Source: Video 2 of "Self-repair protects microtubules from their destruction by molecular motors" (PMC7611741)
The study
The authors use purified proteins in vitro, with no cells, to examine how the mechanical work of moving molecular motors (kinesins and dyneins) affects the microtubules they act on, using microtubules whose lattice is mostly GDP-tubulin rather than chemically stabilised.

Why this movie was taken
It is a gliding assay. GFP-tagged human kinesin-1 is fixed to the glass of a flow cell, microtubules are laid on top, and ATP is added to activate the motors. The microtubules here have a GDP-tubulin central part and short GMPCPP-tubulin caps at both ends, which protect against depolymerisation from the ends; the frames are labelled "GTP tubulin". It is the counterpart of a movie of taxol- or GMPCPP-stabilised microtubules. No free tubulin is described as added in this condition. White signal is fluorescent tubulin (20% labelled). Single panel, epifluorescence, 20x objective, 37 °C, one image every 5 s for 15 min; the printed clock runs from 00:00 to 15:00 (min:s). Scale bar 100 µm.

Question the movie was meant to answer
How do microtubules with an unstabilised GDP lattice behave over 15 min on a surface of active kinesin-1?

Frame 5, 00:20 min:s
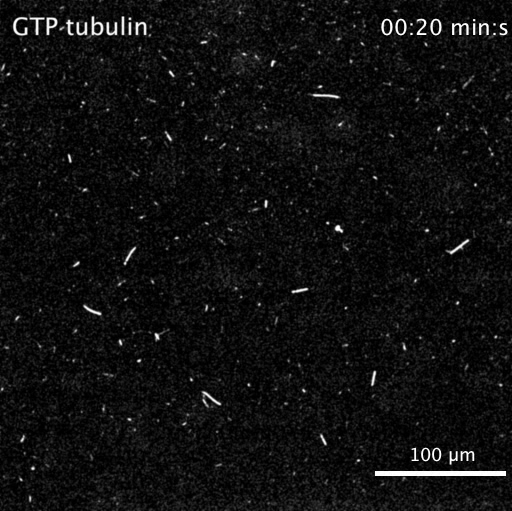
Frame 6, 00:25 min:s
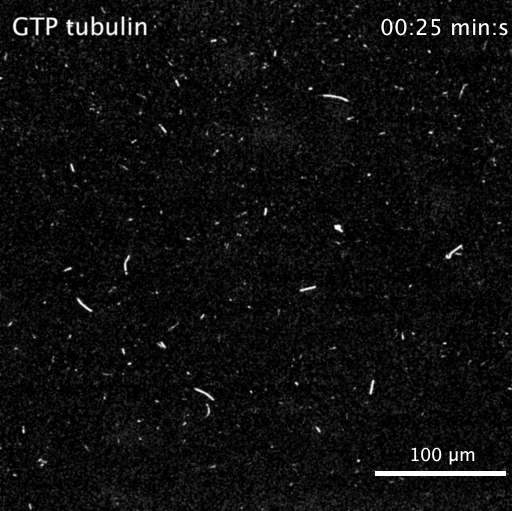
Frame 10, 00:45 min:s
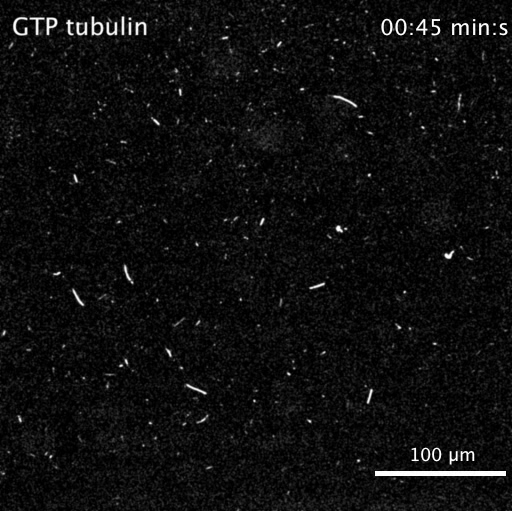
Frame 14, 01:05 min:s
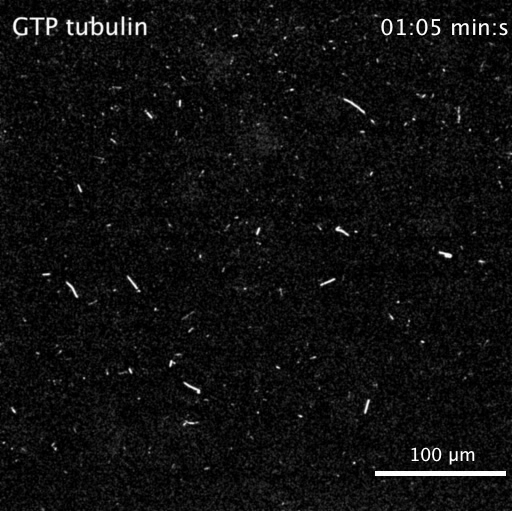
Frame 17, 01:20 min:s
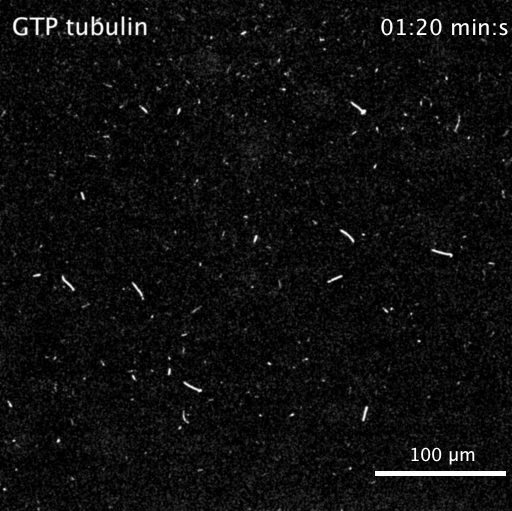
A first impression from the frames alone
The shaft that snaps in the middle is one that had been jammed, folded, buckled and crossed earlier: possible delayed mechanical memory. Seen in frames: the knot near the right side unfolds at 01:05-01:40 into the longest shaft. That shaft grows a transient spur at about 03:15-03:25 while another filament crosses it, recovers, then opens a mid-shaft gap at 06:15 while nearly straight. The break leaves about 9 µm in front and 5 µm behind. The 03:25 spur also lay toward the rear, so fold or spur site and break site may coincide. Inference: earlier bending could have removed dimers or left a defect that grew for about 3-5 min without free tubulin to repair it. Chance failure of the longest target is equally possible.

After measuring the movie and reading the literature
Microtubule dims locally, then snaps, after earlier jams
One gliding microtubule that had been balled up and buckled snapped minutes later while nearly straight, at a spot that had dimmed in the last ten seconds, but both bends had swept along much of its length, so the break cannot be traced to one bent place.

First, what failed or could not be run. Whether a microtubule later breaks where it was once bent cannot be tested here: the one filament in question was bent nearly everywhere, and only a handful of breaks are available.

The history the reader saw is real. The microtubule that breaks at 06:15 jammed at 00:25, coiled into a ball and left it at its former 18 µm. At 03:00 it buckled again, before another filament reached it. At 06:15 it opened a gap at 0.6 of its length while nearly straight, leaving pieces of about 9 and 5 µm. The spur did not lie toward the rear. It began near the front and stayed put on the glass while the shaft slid through, from 0.24 to 0.86 of the length. The knot behaved alike. Much of the shaft passed through both, so coincidence of bend and break carries almost no information.

Brightness at the future break site fell from 0.967 to 0.929 of the shaft median across the buckle (one filament, uncorrected p=0.013), stayed flat for two minutes, and dropped to about 0.8 only in the last 10 s. The late drop is clear; the early step is marginal. Before the buckle the site was not special. Of five jammed filaments, one escaped and still glided intact at frame 110.

In Movie 3, dimming precedes breakage strongly in five of six panels; one of the five is this filament, mirrored. A bend sweeps the shaft about 50 s earlier in two of six. I had suspected that break sites were dim before the bends the authors arrow. On stricter testing this holds only weakly: p=0.08 in the four arrowed panels, 0.11 for five independent panels against central positions.

The source paper already reports the general story: breaks after buckling or encounters, most preceded by local fluorescence loss, and arrows in Figure 1E on bending that precedes weakening. Figure 2K shows dimming before breakage on a tethered, nearly straight microtubule, so sharp bending is not required. PMC9719553 measured curvature-dependent breaking under a memoryless assumption, and PMC13159159 found breaks at high curvature.

My reading: a focal lesion that opened for want of repair, about 0.75 likely. The dimming is seen; tubulin loss as its cause, and any role of the earlier bends, are untested. What is left as new is small: pinned bends travel along the gliding shaft, so a marked bend in one frame does not mark one place on the lattice.

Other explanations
1. Bend-made defect maturing over 2.5-5 min (the first reader's idea): about 0.2 as the origin. For: small post-buckle step. Against: no unique bend site, flat dimming from 03:55 to 06:00, and a sister filament balled up in frames 1-13 and crossed at about 27-34 that still glides at 11-12 µm at frame 110.
2. Pre-existing defect or joint: about 0.3. For: Movie 3 break sites lean dim early (p=0.02 over five independent panels). Against: not significant in the four panels with arrowed bends (p=0.08), nor with a central-position null over five (p=0.11); not seen in the main filament before its buckle.
3. Motor wear or photodamage at a site unrelated to any bend: about 0.45. For: filaments with no seen jam (tracks 8, 18) are also lost, from an end; Figure 2K. Against: nothing here separates it from 2.
4. Focus, compression or tracing artefact making the last dip: about 0.07; the dip holds its material position in two frames and the gap opens there.

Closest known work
Nearest: PMC7611741 (source, opened): same filament, same order of bending, weakening, breakage. Left over: the earlier knot and buckle of this filament, and that its bends travel along the shaft.
PMC9719553 (opened, passages): taxol microtubules gliding on kinesin-1; 111 of 116 breaks in pinned filaments, rate rising with curvature, breaking assumed memoryless. Differs: breaks while pinned and curved; here nearly straight, minutes later.
PMC13159159 (opened, passages): kinesin-driven buckling damages the lattice and breaks lie at high curvature; seeds anchored, break during bending.
PMC13345139 and PMC7280784 (abstracts only): kinesin-1 damage and CLASP repair.

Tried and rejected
First kymograph contaminated by neighbouring spots; redone. Progressive dimming from buckle to break: not found (rho 0.06). Bend site against break site as a memory test: rejected, since both bends swept much of the shaft. Jam as predictor of fate: 5 jammed filaments; 2 escaped (one broke about 59 frames after release, one intact at frame 110 or later), 1 lost while jammed, 2 (tracks 10, 11) jammed shortly before their tracks end; too few, no rate. Track 12 had a stuck trailing end at frames 13-19 and lost about half its length at 20-21: a bend followed at once by loss, not a delay. Pre-marked break sites: weakened by stricter nulls. Not run: jam scoring in Movies 1 and 8, and many-filament bend-against-break mapping, which these few breaks cannot support.

